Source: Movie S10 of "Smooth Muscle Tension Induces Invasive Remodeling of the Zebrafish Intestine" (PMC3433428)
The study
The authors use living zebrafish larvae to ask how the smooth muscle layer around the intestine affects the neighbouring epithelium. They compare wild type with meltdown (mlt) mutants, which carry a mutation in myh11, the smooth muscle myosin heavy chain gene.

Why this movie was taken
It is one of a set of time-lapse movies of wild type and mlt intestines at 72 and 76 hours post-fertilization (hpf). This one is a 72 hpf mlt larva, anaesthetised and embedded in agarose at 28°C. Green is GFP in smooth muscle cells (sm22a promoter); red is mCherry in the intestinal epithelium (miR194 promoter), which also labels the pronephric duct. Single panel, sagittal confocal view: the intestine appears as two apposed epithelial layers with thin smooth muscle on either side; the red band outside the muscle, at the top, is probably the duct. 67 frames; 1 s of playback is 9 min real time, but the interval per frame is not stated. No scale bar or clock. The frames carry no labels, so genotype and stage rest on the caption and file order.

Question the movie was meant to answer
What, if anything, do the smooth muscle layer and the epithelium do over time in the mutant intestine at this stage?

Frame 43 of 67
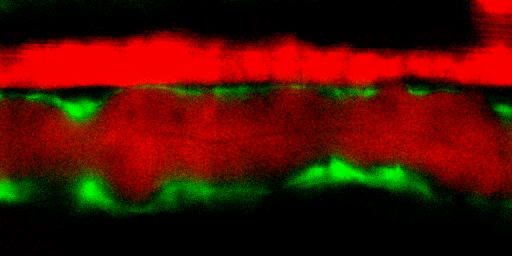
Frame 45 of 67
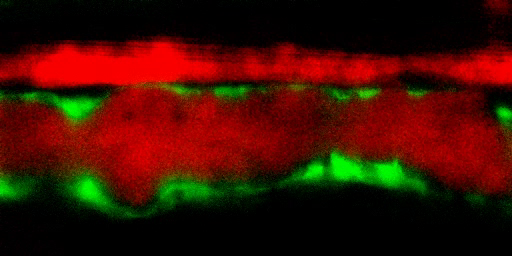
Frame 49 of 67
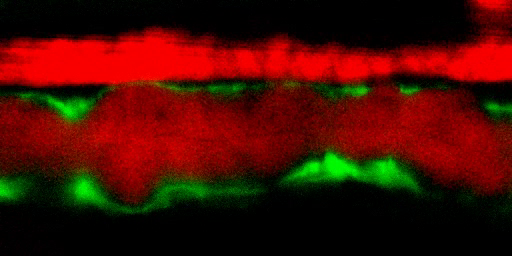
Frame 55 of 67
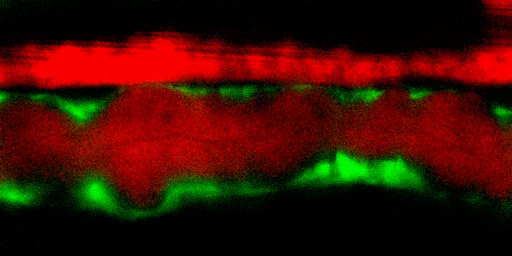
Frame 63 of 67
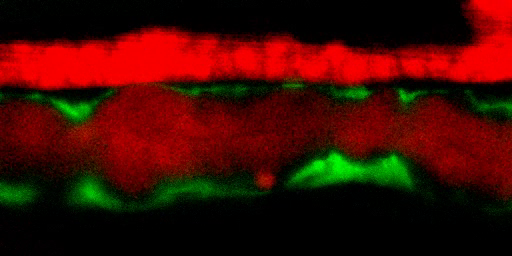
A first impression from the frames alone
A second, apparently non-relaxing constriction forms during the movie, with the ventral side leading. Seen: the ventral sm22a-GFP muscle thickens and rises from about frames 42-45. The duct-side strands deepen later (about 52-57), and one becomes a lasting V by 61-67. The outer ventral border also arches inward (49, 57, 67), so the wall itself moves and the change is more than brighter GFP. The narrowing survives comparison of frames with a similarly thick duct (28, 38, 53, 65). Background knowledge: mlt carries a smooth muscle myosin mutation, and slow tonic contraction has been reported. Inference: the mutant coat contracts at discrete sites that are recruited one after another, and a site may start on one side before the ring is complete. The duct side could lag because it is tethered beside the duct, or because the optical section reaches it differently.

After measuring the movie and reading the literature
Mutant fish gut narrows in a "no-contraction" movie
In one mutant larva, in a movie captioned as showing no smooth muscle contraction, one stretch of gut slowly narrows by about a fifth and does not reopen, after the first hour that the paper's figure shows; muscle force as the cause is likely but untested.

First, what cannot be shown: this is one site in one larva in one optical section. No z-stack rules out rotation, and nothing in the deposited material opened tests force at this site. Two statements in my first report were too strong. The site does not deepen from frame 1, and it narrows by about a fifth, not a third.

Meltdown larvae carry an unregulated smooth muscle myosin. The authors report slow tonic contraction at 76 hpf, and say that at 72 hpf they could detect none in six mutants, citing this movie. The first reader saw a second narrowing form. That is partly right.

The recording wobbles in focus and is refocused between frames 27 and 28. The refocus shifts most edges, controls included, so I measured only within each part. Before it, the site does not move (+0.2 px per 40 frames). After it, the ventral wall moves inward over x 335-420, by 18.7 px per 40 frames at x=380, with focus regressed out, while positions at x 78-200 do not narrow. In matched frames this is 21% in one focus phase and 14% in the other. Weaker narrowing occurs at three other positions, and in the second phase it stops by frame 57.

The epithelial edge and the inner edge of the muscle agree at this site. In the one wild-type 72 hpf larva the red edge also seems to narrow on the left, but the muscle edge does not follow it at nine of ten positions. The mutant's local rate was not reached in any of 423 overlapping wild-type windows. Muscle GFP gathers at the site and the outer wall arches.

A shallow ridge and the left notch are both present at frame 1, so recruitment of sites in sequence is not shown. Dorsal strands change after the ventral wall, but by as little as 2 or as many as 17 frames depending on the pair, and their signal varies with focus. Ventral-first is a suggestion only.

Figure 6G,H show this field at 0 and 60 min and agree with my measurements for that hour. At an inferred 3 min per frame, the narrowing falls at about 73.4-75.3 hpf. An irregular mutant contour is published at 74 hpf (Fig 1B). The Lifeact movie from 72 hpf does not show clear deepening.

The simplest account is early local build-up of the known phenotype, at about 0.65; drift or rotation remains the main rival. The caption 'absence' holds for the figure's hour and is doubtful for this larva afterwards. The paper's mechanism is untouched. Volumetric imaging of several larvae from before 72 hpf would settle onset and side.

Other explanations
1. Rotation or depth drift through a pre-existing ridge (~0.22). FOR: focus wobble, refocus at the splice, no movement before it, smaller narrowing at x=30, 250, 470, no z-stack. AGAINST: persists in both focus phases and after regression; x 78-200 do not narrow. Not excluded.
2. Muscle cells rounding up, retracting or piling up after coat rupture, or epithelial invasion reshaping the wall (~0.1). FOR: GFP concentrates at the site and thins at x 250-285. AGAINST: outer border arches inward. Not excluded.
3. Bleaching or edge threshold alone (~0.03). It does explain much of WT's apparent narrowing. AGAINST here: red and green edges agree at three thresholds and site GFP rises 2141 to 3626 (frames 28-64).
4. Sites recruited one after another: not supported. The left notch and the second ridge both exist at frame 1; the notch shows no tightening after the splice (+1.4 [-2.6,5.6]).
5. Dorsal lag as tethering versus optical section: undecided.

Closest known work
Nearest opened: PMC3433428 (source). Same mutant, reporters and kind of event (progressive tonic contraction at 76 hpf). Left as new: in 1 larva, a local narrowing already in the nominal 72 hpf recording, after the hour in Fig 6G,H.
PMC4892660 (opened by passages): restates slow tonic contraction of newly formed mlt muscle and cites the 2012 imaging; graded myh11 alleles. No site-by-site onset or ventral-first order in the passages read.
PMC11458798, PMC8206791, PMC8821699 (search listing only, not opened): gut calcium waves or contraction outside mlt; leads only.
Wallace et al. 2005 (original mlt paper) did not appear in the searches and was not read.

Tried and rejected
- Fixed-line gut height (80 to 55 px, '-31%'): included the splice and no drift correction; replaced.
- Three-position indentation index before the splice: partly flank movement.
- Half-change times over the whole movie (ventral 31-39, dorsal 53-59): shortened when restricted to 28-67, so the restricted values are used.
- Dorsal depth contour: zero until late, jumps to 44 px at 57-58.
- Left notch green edge: moves outward (+12) more than the red edge; not read as relaxation.
- S3/S5 outline by fixed threshold: affected by brightness and cysts; inconclusive.
- File metadata for frame rate: unavailable.

